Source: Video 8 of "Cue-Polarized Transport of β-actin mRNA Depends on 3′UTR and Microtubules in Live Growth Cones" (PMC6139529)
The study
The authors film fluorescent RNA in axons and growth cones of Xenopus laevis retinal ganglion cells, in culture and in the living embryo, and test how a guidance cue, the cytoskeleton and RNA sequence affect its movement.

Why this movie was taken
It belongs to the part on endogenous RNA, labelled broadly (all RNA types) with fluorescent UTP, and checks whether what was seen in cultured axons also occurs in vivo. It shows retinal axon terminals in the optic tectum of a lightly anaesthetised embryo, by spinning-disc confocal; no cue or drug is mentioned. Single panel, two channels: red is most likely the axon label (membrane GFP, shown in false colour) and white the labelled RNA; the colour assignment is inferred, as the file has no descriptive caption. The printed clock runs from 0 to about 12 min 37 s, roughly 3 s per distinct frame (estimated). Scale bar 5 µm.

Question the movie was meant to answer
What forms does labelled RNA take in axon terminals in the living brain, and how, if at all, do they move or change over time?

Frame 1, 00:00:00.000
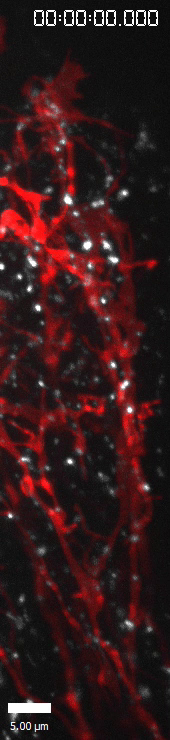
Retinal ganglion cell axons have reached the optic tectum of this living embryo, where their terminals branch and search for synaptic partners far from the cell bodies in the eye. In such axons, other work shows that RNA travels packaged with proteins as granules, carried by motors, mainly along microtubules, and that local translation helps growth cones steer and branches form. The experiment asks whether the RNA behaviour seen in culture, such as directed runs, jitter, pausing, and merging or splitting of granules, also occurs in intact brain.

The arbor looks healthy and exploratory: the membrane marker outlines slender, roughly parallel shafts that give way to varicosities, broad sheet-like expansions and fine filopodia. Labelled RNA is mostly punctate, from faint specks to bright bodies nearly 1 µm across. Because blur enlarges small objects, the brightest are probably RNA-rich granules or close clusters. Some line up along axon shafts, as transport cargo would, while others lie beside the thick terminal, including an elongated one that could be two neighbours or a granule moving during exposure. Many puncta sit where no membrane is labelled, so they may belong to unlabelled axons or tectal cells. A single frame cannot yet separate moving granules from anchored ones.

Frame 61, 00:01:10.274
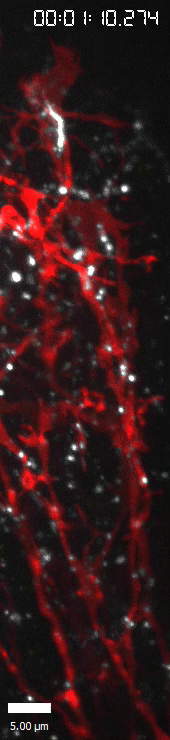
Besides puncta, these axons carry a long RNA-rich body that runs the whole visible length of the axon in under a minute. It enters on the side away from the growth cone by 3.5 s, crosses on a thin process to the thick shaft, follows that shaft and crosses the broad terminal by about 35 s. It is one object: each successive image, about 3.5 s apart, shows a single body 4.5–5 µm long further along the path. It covers about 60 µm in 39 s, averaging 1.6 µm/s and peaking near 2.3 µm/s, then slows to about 0.3 µm/s as it nears the growth cone. Such sustained speed points to motor-driven, probably kinesin-based, anterograde transport; RNA granules in these axons average only about 0.17 µm/s (PMC5563073). It hooks around bends and keeps its length when nearly still, so motion blur alone cannot explain its shape. It could be a train of granules or RNA on a tubular organelle.

Its brief overlap with a bright cluster at 35 s leaves the cluster behind, so this was probably passage rather than lasting fusion. Many other bright granules only jitter locally, as if tethered or paused, while the growth cone's spiky margin reshapes and pushes forward by over 1 µm.

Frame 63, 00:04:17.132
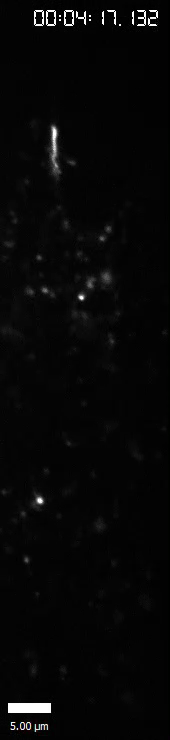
The long RNA-rich body has stayed near the base of the growth cone for about three more minutes instead of running on at its earlier speed, suggesting that its cargo has docked or is poorly engaged by motors there. It is still roughly 5–6 µm long and the brightest structure, but it has straightened. The surrounding granules have shifted back together by about 4 µm, a movement of the field or tissue, whereas the body has shifted only about 2.4 µm. Relative to its surroundings it has therefore probably crept almost 2 µm toward the growth cone rather than moved back. Keeping its length for so long favours a cohesive assembly, or RNA on a tubular organelle, over a chance line of independent granules. A faint spur beside its rear end could be a separate granule or a side branch.

Discrete puncta still gather near the branched terminal, but only their overall pattern, not each granule, can be matched across this gap. The membrane signal is missing here and the RNA looks dim, probably from acquisition or display, so neither axon retraction nor RNA loss can be inferred.

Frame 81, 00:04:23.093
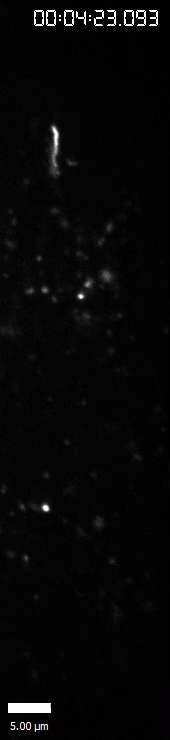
On this six-second scale most of the RNA stays put while a few granules move on their own, so anchored and mobile pools coexist in the living tectum. The brightest isolated granule, well away from the terminal cluster, creeps about 1 µm in small uneven steps, averaging 0.2 µm/s. A dimmer companion trails it and swings round its side, perhaps a linked granule. A nearby granule drifts slightly the other way, so tissue drift alone cannot explain this. Brief motor pulls against a tether are plausible; confined diffusion is also possible.

Just ahead of it, a faint granule stretches into two spots, and a dim spot then lies about 2 µm further on. This could be a granule splitting, with one part leaving at over 1 µm/s, or a second granule passing through focus.

The long RNA-rich body keeps its position and length, flexing only slightly, which supports docking. Its "spur" now sits across a gap, favouring a separate granule. Granules in the terminal cluster mostly jitter.

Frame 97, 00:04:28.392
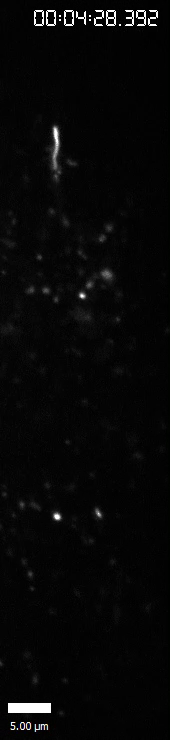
Different RNA granules now behave independently within a few micrometres of each other, so transport here appears to be regulated locally. The brightest isolated granule advances about 1.5 µm in 5 s, in the same direction as before. It moves at up to roughly 0.5 µm/s in some steps and nearly stalls in between, while the terminal cluster stays put. This persistence favours intermittent motor-driven movement over confined diffusion. Its dim companion stays behind as the gap roughly doubles, weakening the earlier idea that the two are linked.

A neighbouring granule shifts almost 1 µm a different way, sharpening as it probably rises into focus; its elongated shape suggests a pair or a short RNA-rich body. Another granule, on the opposite side, elongates and then resolves into a faint spot left behind and a brighter one over 1 µm ahead. This could be splitting or two overlapping granules separating.

The long RNA-rich body flexes but does not travel, consistent with continued docking.

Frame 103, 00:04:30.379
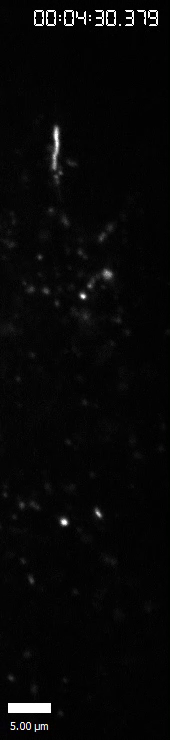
The brightest isolated granule now makes a sustained run, covering about 1.1 µm in 2 s at a fairly steady 0.5 µm/s without its earlier stalls. The elongated granule beside it stays put, so tissue drift cannot explain the run. Steady movement along one line fits motor-driven transport, and faint RNA signal along the path ahead may mark the same axon, though without the membrane label neither axon identity nor anterograde direction can be established.

Farther from the terminal cluster, a dimmer granule enters from the edge and runs about 2 µm at roughly 1 µm/s, showing that small granules also travel processively.

Two dim granules close a gap of nearly 2 µm within about 1.3 s, approaching from opposite sides until they form one spot, which then elongates. They may have merged briefly, or simply met in a narrow axon below the resolution limit; their opposing motion suggests transport in both directions.

The long RNA-rich body and terminal cluster remain anchored.

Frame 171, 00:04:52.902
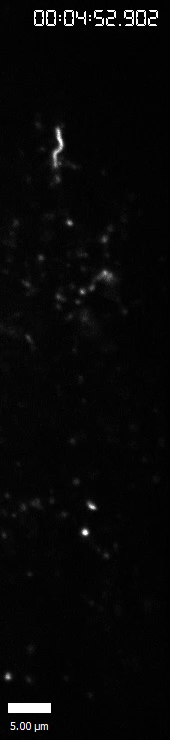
A small RNA granule far from the terminal cluster makes the longest run of this interval. One of the two that had just met breaks away from the other, heading away from the cluster, and covers about 4 µm in 3.5 s, over 1 µm/s. It then slows and, roughly 7 µm from its start, overlaps a stationary granule near 4:39. By 4:42 two spots are separate again and one creeps onward, so the contact did not become lasting fusion.

The bright isolated granule instead switches from running to near-stalling, as expected when motor engagement changes or cargo meets a local anchor. It advances about 2 µm in the first 7 s, then under 1 µm in the next 15 s. The elongated granule beside it creeps about 1 µm the opposite way, again arguing against tissue drift. A dim granule closes on the stalled one from ahead, overlaps it near 4:50 and emerges behind within 3 s, so oncoming cargoes probably pass each other. Farther away, a bright granule enters by about 2.5 µm, then reverses, suggesting opposing motors or a track change.

The long RNA-rich body gradually kinks while its ends stay nearly fixed, as a flexible, cohesive structure would if compressed or carried by a bending axon. In the terminal cluster, a curved RNA-rich strand becomes more beaded.

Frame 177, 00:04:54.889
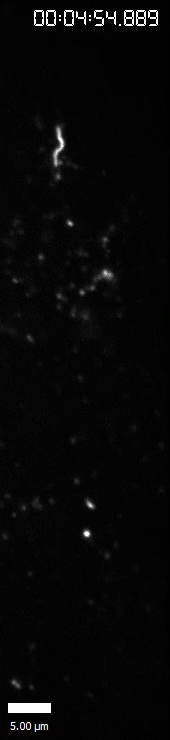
Motor activity now shows up mainly in one pair of RNA granules far from the terminal cluster. The bright granule that had entered and reversed heads inward again, lurching about 0.7 µm in 0.7 s, then slowing to roughly 0.3 µm/s. During the lurch it changes from a round spot into a two-lobed body about 1 µm long. That shape persists after it slows, so motion blur alone cannot explain it. A pair of joined granules, or an elongated RNA-rich body, has probably swung into the focal plane or been stretched by uneven motor pull; early splitting is possible, but no gap opens.

Its dim neighbour moves about 0.8 µm, mostly in the last second, while a fainter granule nearby stays put, so local tissue drift is unlikely.

The bright isolated granule creeps only about 0.2 µm, still near-stalled, although a faint RNA trail to a stationary spot ahead suggests a continuing path. The long RNA-rich body keeps its kink, so the bend is not a momentary flicker.

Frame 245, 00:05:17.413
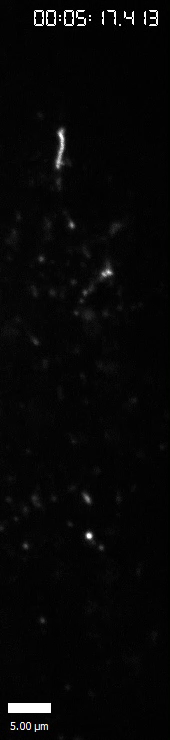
The long RNA-rich body relaxes its kink without leaving its docking site. The bend sharpens for about 4 s, then opens, fastest between about 4:59 and 5:02 and more slowly until about 5:10, leaving a gentle curve. Its ends shift by about 0.5 µm or less and it stays unbroken. This reversible bending strengthens the case for one flexible, cohesive structure, perhaps RNA on a tubular organelle. Changing motor or cytoskeletal forces could bend it, as could movement of the axon; part of the bend may also have tilted out of focus.

In the terminal cluster, the bright end of the curved strand resolves into two granules, which stay side by side for nearly 20 s, so their association is stable but not fused.

The bright isolated granule remains stalled, moving about 0.4 µm in 22 s. A dim granule lingers just over 1 µm ahead, without merging. Meanwhile another granule enters from the edge, waits about 3 s, then apparently runs inward at roughly 0.6–1.2 µm/s, if correctly matched. The far two-lobed body fades within 4 s, probably leaving focus.

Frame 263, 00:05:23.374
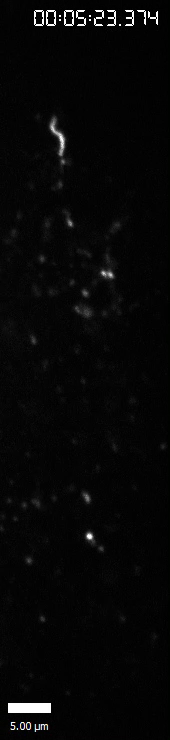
The long RNA-rich body resumes travel, so its docking was a reversible pause. Its front swings sideways within about 1.3 s, then heads toward the growth cone while the rest follows through the same curve. The rear advances about 1.4 µm, fastest near 0.6 µm/s between 5:18.7 and 5:20, then almost stalls. Its length stays close to 5 µm, and the S-bend hardly moves as the body threads through it. That suggests a flexible, cohesive cargo following a curved axon or microtubule track, probably pulled from its front by motors. Axon movement alone is less likely, because the neighbouring "spur" stays in place as the rear pulls clear, confirming it as a separate granule and possibly a former anchor.

In the terminal cluster, the paired granules separate slightly but remain neighbours. The bright isolated granule is still stalled, while a dim granule beyond the cluster runs about 1.7 µm, mostly in the first 2 s, showing that these behaviours are locally independent.

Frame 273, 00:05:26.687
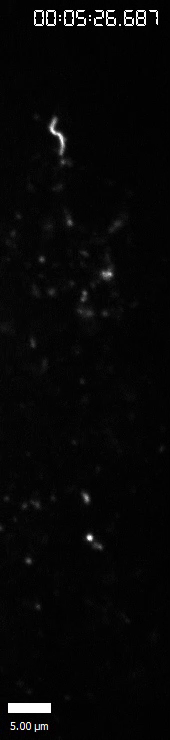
The long RNA-rich body has paused again after its short advance, so its transport is stop-and-go. Its ends shift by only about 0.3 µm in 3.3 s while the S-bend persists, suggesting that the curve is held by its track or by tension rather than needing active travel.

In the terminal cluster, the paired granules blur into one dimmer patch between 5:24.0 and 5:25.4. Nearby puncta brighten or fade in the same step, so a small focal shift of the tissue explains this better than fusion. Just beside them, a round granule lengthens and then shows two lobes about 0.7 µm apart: perhaps early splitting, or a pair tilting into the focal plane.

Directed transport continues in a dim granule far from the cluster, which moves about 1.5 µm toward it in uneven steps, reaching roughly 1 µm/s in the last 0.7 s while a neighbour stays put. The bright isolated granule remains stalled as the dim one ahead elongates and comes about 0.5 µm closer, without clearly merging.

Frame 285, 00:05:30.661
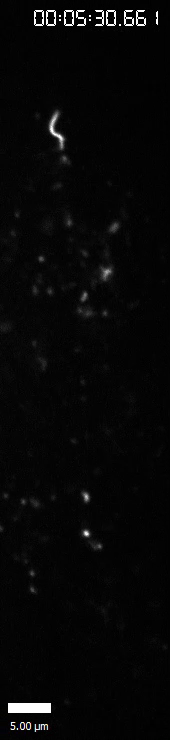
Opposing transport dominates this interval: far from the terminal cluster, two dim RNA granules approach each other, closing a gap of about 5 µm to 2 µm without meeting. The one that was already heading toward the cluster covers another 2 µm, slowing around 5:28 before another burst near 1 µm/s. The other stays almost still until 5:28.7, then moves about 1.3 µm in 2 s. Independent starts and opposite headings rule out shared tissue drift and suggest motor-driven traffic, on one axon or on neighbouring axons.

The bright isolated granule creeps about 0.6 µm, mostly in the first 2 s, away from the dim granule that had approached it, which argues against fusion. A faint link between them may be RNA or blur.

The long RNA-rich body restarts, gaining roughly 0.6 µm toward the growth cone, mainly after 5:29.3. It again threads through its bend, supporting a curved track.

In the terminal cluster, the two-lobed granule becomes one compact spot by 5:28.7, so the early splitting suggested before now looks unlikely; overlap or merging fits better.

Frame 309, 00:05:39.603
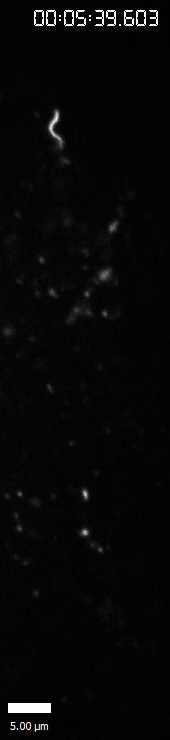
The two opposing RNA granules far from the terminal cluster meet, then separate. They overlap near 5:33.3 and are apart again within about 1.3 s. Their incoming headings favour passing over a bounce, though their similarity leaves identity uncertain. The granule now heading toward the cluster passes dim, stationary RNA and accelerates from about 0.7 to over 1.2 µm/s after 5:37, consistent with motor transport regaining speed after crowding. The outgoing one advances, pauses, then moves again. A second spot ahead of the fast granule may be a resident.

Nearer the cluster, another elongated granule moves away more steadily, about 3 µm at 0.3 µm/s, suggesting slower but persistent transport.

Within the cluster, the granule that had looked compact resolves into two spots over 1 µm apart, so lasting merger is unlikely; temporary overlap or splitting fits better. Nearby RNA forms an oblique beaded strand, perhaps along one branch.

The long RNA-rich body pauses again with its bend intact. The bright isolated granule also remains stalled, briefly touching its dim neighbour without lasting fusion.

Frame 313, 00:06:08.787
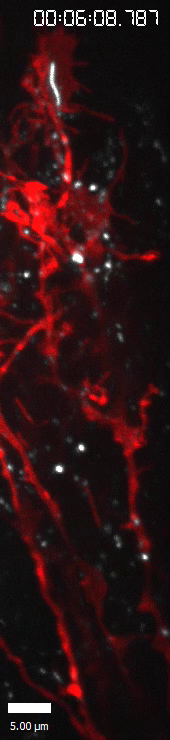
The long RNA-rich body lies inside the growth cone, where local translation might use its cargo. With the membrane marker visible again, its front sits about 4 µm behind the lamellar edge and its rear near the neck. Its image has shifted roughly 5 µm over 29 s, but the surrounding granules shifted together by about the same amount, so the body has barely moved relative to the tissue. It had therefore probably reached the base of the growth cone already, while the membrane was unseen. It remains about 5 µm long, but its S-bend has relaxed into a gentle curve, as expected of a flexible, cohesive cargo.

The arbor is intact, with filopodia and broad terminals, so loss of the membrane signal was not retraction; the growth cone has in fact broadened and extended slightly since 1:10. Puncta lie along the distal shaft behind the long body, and others sit on a neighbouring labelled axon. The two brightest isolated granules lie off labelled shafts; if they are the ones followed earlier, they probably belong to unlabelled axons or tectal cells.

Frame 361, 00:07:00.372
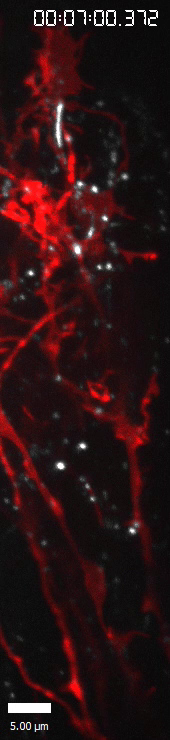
The long RNA-rich body reverses and withdraws from the growth cone into its neck, so delivery to the terminal was not permanent. It moves back about 5 µm, mostly between 6:24 and 6:44 at roughly 0.2 µm/s, then nearly stops. The growth cone and isolated granules barely shift, so this is real retrograde movement, probably dynein-driven or coupled to retrograde cytoskeletal flow. The body keeps its length while its curve reverses, again indicating a flexible, cohesive cargo.

In the terminal cluster, the brightest body develops a protrusion by 6:44. By 7:00 it is smaller, and an elongated granule lies about 2.5 µm away along a faint RNA path. This suggests splitting and departure, though another granule could have arrived.

On a labelled axon, a granule travels about 4 µm toward a stationary one at a side branch, probably anterogradely. They overlap by 6:50 and remain adjacent at 7:00, suggesting shared docking; fusion is unproven.

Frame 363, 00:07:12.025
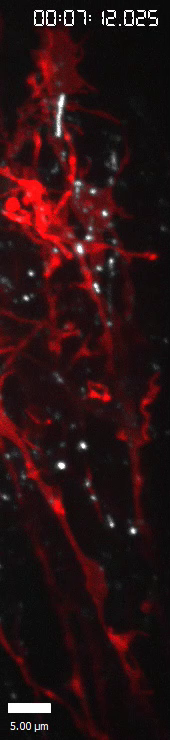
The long RNA-rich body has moved back toward the growth cone, so its retrograde withdrawal was one leg of a bidirectional path rather than final removal from the tip. Both ends advance about 1 µm in 12 s, averaging near 0.1 µm/s, while the two brightest isolated granules barely move. It keeps its roughly 5 µm length but straightens, consistent with a cohesive, flexible cargo under changing motor pull or tension.

Near the terminal cluster, a bright two-lobed RNA body now lies against a labelled shaft, about 5 µm back from the cluster's brightest granule, which stays put. Only a faint smear lay between these sites before, so RNA may have moved retrogradely. However, the shaft also sharpens, so entry into focus is equally plausible.

At the side branch, the brighter granule of the adjacent pair stays put just beside the labelled axon. Its partner on the axon has nearly vanished, but the axon's membrane marker dims by about half there too, so the partner has probably left focus rather than departed. A granule about 2.5 µm away brightens almost in place, again suggesting focus.

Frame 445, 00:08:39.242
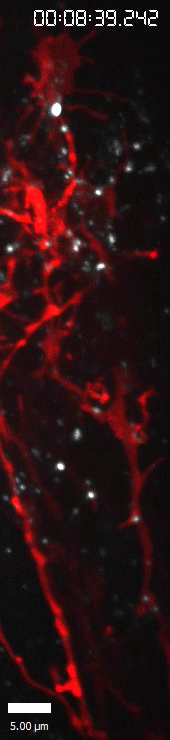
Bright RNA granules leave two established sites. In the terminal cluster, the brightest body elongates by 7:38; a granule then separates and travels about 5 µm in 10 s, near 0.5 µm/s, obliquely away from the growth cone, while the rest of the cluster stays. This is a clear departure, though it may have been parked there rather than split off. The bright granule beside the side branch leaves its resident neighbour from about 7:44 and covers some 6.5 µm by 8:20, fastest near 0.5 µm/s, so their contact was not fusion. It stops in line with a thin labelled process, having crossed unlabelled space, so it probably travels in another axon. The two-lobed RNA body on the labelled shaft moves about 4 µm away from the terminal by about 7:40, meets a resident spot and stops, supporting retrograde movement.

The long RNA-rich body bends until about 7:38, straightens and stretches to roughly 6.5 µm while thinning by 8:23. Within one 3 s step, before 8:33, it becomes a compact, bright body under 2 µm long. The surrounding membrane and granules barely change in that step and its total signal holds nearly steady, so a field-wide focus jump is unlikely; recoil after stretching or coiling fits, although a rod tipping end-on remains possible. The brightest isolated granule stays anchored.

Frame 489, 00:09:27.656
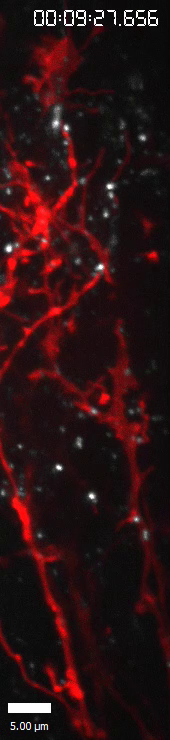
On the labelled axon with the side branch, an RNA granule travels steadily toward the broad terminal, so probably anterograde supply continues. It covers about 7 µm in 48 s, averaging 0.15 µm/s, quickens to roughly 0.25 µm/s around 9:02–9:08, then slows about 2 µm short of the stationary granule at the side branch. Because that granule and the bright isolated ones hold still, tissue drift cannot explain the run; motors working against frequent pauses or tethers could.

The long RNA-rich body stays at the growth cone neck, lengthens again to about 2 µm and resolves into two lobes by 9:08. It then dims without any fragment visibly leaving. This could mean beading or early splitting, but cluster granules also blur as a neighbouring branch sharpens, so tilting and focus drift are equally plausible and RNA loss cannot be inferred.

The broad terminal shows a new thin process, perhaps growth or the same focal shift, and a bright granule near the cluster creeps about 1.4 µm toward dimmer neighbours.

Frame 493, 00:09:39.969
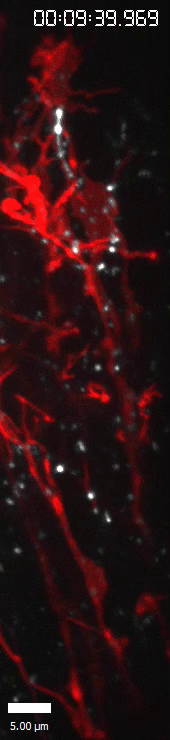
The long RNA-rich body at the growth cone neck has not lost its RNA: it is again the brightest structure, at nearly the same site, so its earlier dimming was mostly a focal effect. It now shows two compact lobes about 2 µm apart, joined by a thinner bridge, and a fainter beaded strand trails about 6 µm back along the axon. This suggests granules strung along one track or a beaded tubular organelle; stretching or early splitting is possible, but no fragment visibly separates.

The membrane-labelled shafts change far too much in 12 s to be growth or retraction, while several bright granules hold position, so the focal plane has shifted. It exposes a broad, sheet-like terminal dotted with small RNA granules.

A thin labelled process now appears to lead to one of the bright isolated granules, with two smaller granules in line beyond it. This weakens the earlier view that this granule belongs to an unlabelled cell. The side-branch granules cannot be followed, so the incoming granule's arrival remains unknown.

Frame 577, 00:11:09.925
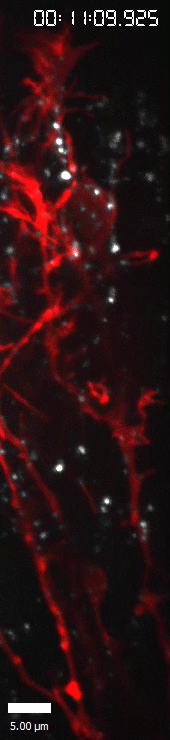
The long RNA-rich body at the growth cone neck now comes apart into separate granules, supporting a string of granules over one indivisible structure. Its brightest lobe slides about 2 µm away from the growth cone by 10:53, averaging under 0.03 µm/s, while a rear granule brightens from 10:40. By 11:09 the bridge is gone: three smaller spots remain near the tip, and the brightest granule sits about 3–4 µm behind them. RNA may have split off and moved retrogradely, or a separate granule may have come into focus, since the growth cone and broad terminal also change sharply then.

A granule below the broad terminal apparently moves about 4 µm away from the growth cone by 10:24, then stalls, so retrograde traffic may not be confined to one branch. Granules creep along the broad terminal's margin while those inside barely move.

The brightest isolated granule stays anchored, while its neighbour drifts about 2 µm off the thin labelled process, weakening the suggestion that this process contained it.

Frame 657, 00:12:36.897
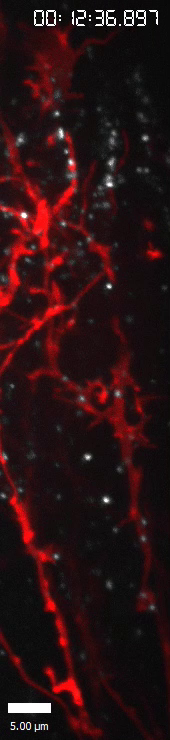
The brightest isolated granule, long anchored, breaks free and runs, so its docking was reversible. It starts creeping by 11:22, then covers about 9 µm between 11:26 and 11:42 at roughly 0.6 µm/s, peaking near 0.75 µm/s and heading away from the terminals. Each successive image shows it further along. It passes a resident bright granule without fusing; that granule stays behind, which rules out tissue drift. It then slows, backs up by nearly 1 µm between 12:08 and 12:14, and apparently runs another 4–5 µm by 12:24, dimming as it probably leaves focus. This start, pause, reversal and restart fits opposing motors working against local anchors.

The former long RNA-rich body now behaves as separate granules: its front spot creeps just over 1 µm toward the growth cone by 12:04, while the brightest rear granule shifts by under 1 µm. Two middle spots become one, by overlap or merging. The rear granule then dims as the broad terminal gives way to a sharper branch, so a focal shift explains this better than RNA loss.

Beside the thick branch, another bright granule moves about 4 µm toward the growth cone between 11:22 and 12:04, pauses, then returns nearly 2 µm by 12:36, consistent with bidirectional transport.

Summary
Retinal axon terminals in the living tectum hold RNA in discrete packages, many of them paused or jittering and others making directed runs. This fits motors working intermittently against local anchors. Between 4:17 and 4:53 a bright granule advanced, ran at about 0.5 µm/s and stalled, while a dim one ran about 7 µm in the opposite-to-terminal direction. Between 5:27 and 5:40, two granules approached from opposite directions, overlapped and separated. A granule left the terminal cluster at 7:41, and one that had been anchored for minutes ran about 9 µm from 11:26.

A flexible RNA-rich body about 5 µm long travelled some 60 µm along the axon in the first 40 s, at up to 2.3 µm/s, then slowed and paused near the growth cone. It kinked and relaxed, then threaded forward through an S-bend at 5:18–5:23. It lay in the growth cone at 6:08, withdrew to the neck by 6:44, stretched, became compact within 3 s (by 8:33), and later looked lobed (9:39) and finally like separate spots (11:09–12:36). The arbor persisted throughout, but focal shifts make late apparent growth, splitting or loss of RNA uncertain.

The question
The movie answers this well for form and movement. It shows RNA as round granules, two-lobed or elongated bodies, beaded strands and one long flexible body. Stationary and moving pools lie side by side, with stop-and-go runs of about 0.2–1.3 µm/s in opposing directions and one faster cargo. Earlier work in these axons likewise found about 59% of granules mobile and 41% stationary per minute, moving both ways (PMC5563073).

Merging and splitting remain unproven. Several apparent mergers came apart again (4:39–4:42, 5:30–5:40), the granule leaving the cluster may only have been parked there, and the late break-up of the long body coincides with focal change. The membrane marker is missing during the finest-sampled interval, and the field shifts by about 4–5 µm at its start and end, so direction and axon identity are often inferred there. Motor dependence was not tested.

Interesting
First, the long body travels far faster than typical RNA granules, bends reversibly and follows its own curve. I am confident of its movement as a unit until about 8:30, but not of its identity. It could be a train of granules or RNA on a tubular organelle. Earlier dual imaging found that labelled UTP and mitochondria mark distinct structures, although RNA granules often stop on mitochondria (PMC5563073); RNA granules also associate with late endosomes (PMC6333918). Co-imaging mitochondrial and endosomal markers would test this.

Second, this body slows and pauses near the growth cone and withdraws after entering. The neck may be a checkpoint where microtubule organisation or anchoring regulates delivery. Confidence is moderate for the behaviour, low for a checkpoint, because this is one body. Tracking many cargoes with labelled microtubules, then perturbing dynein or actin locally, would help.

Third, granules often meet, overlap and part, so contact may rarely cause lasting fusion. Confidence is moderate, since identities can swap and tracks may lie at different depths. Two-colour RNA labelling with fast volumetric imaging could distinguish passing, exchange and fusion.

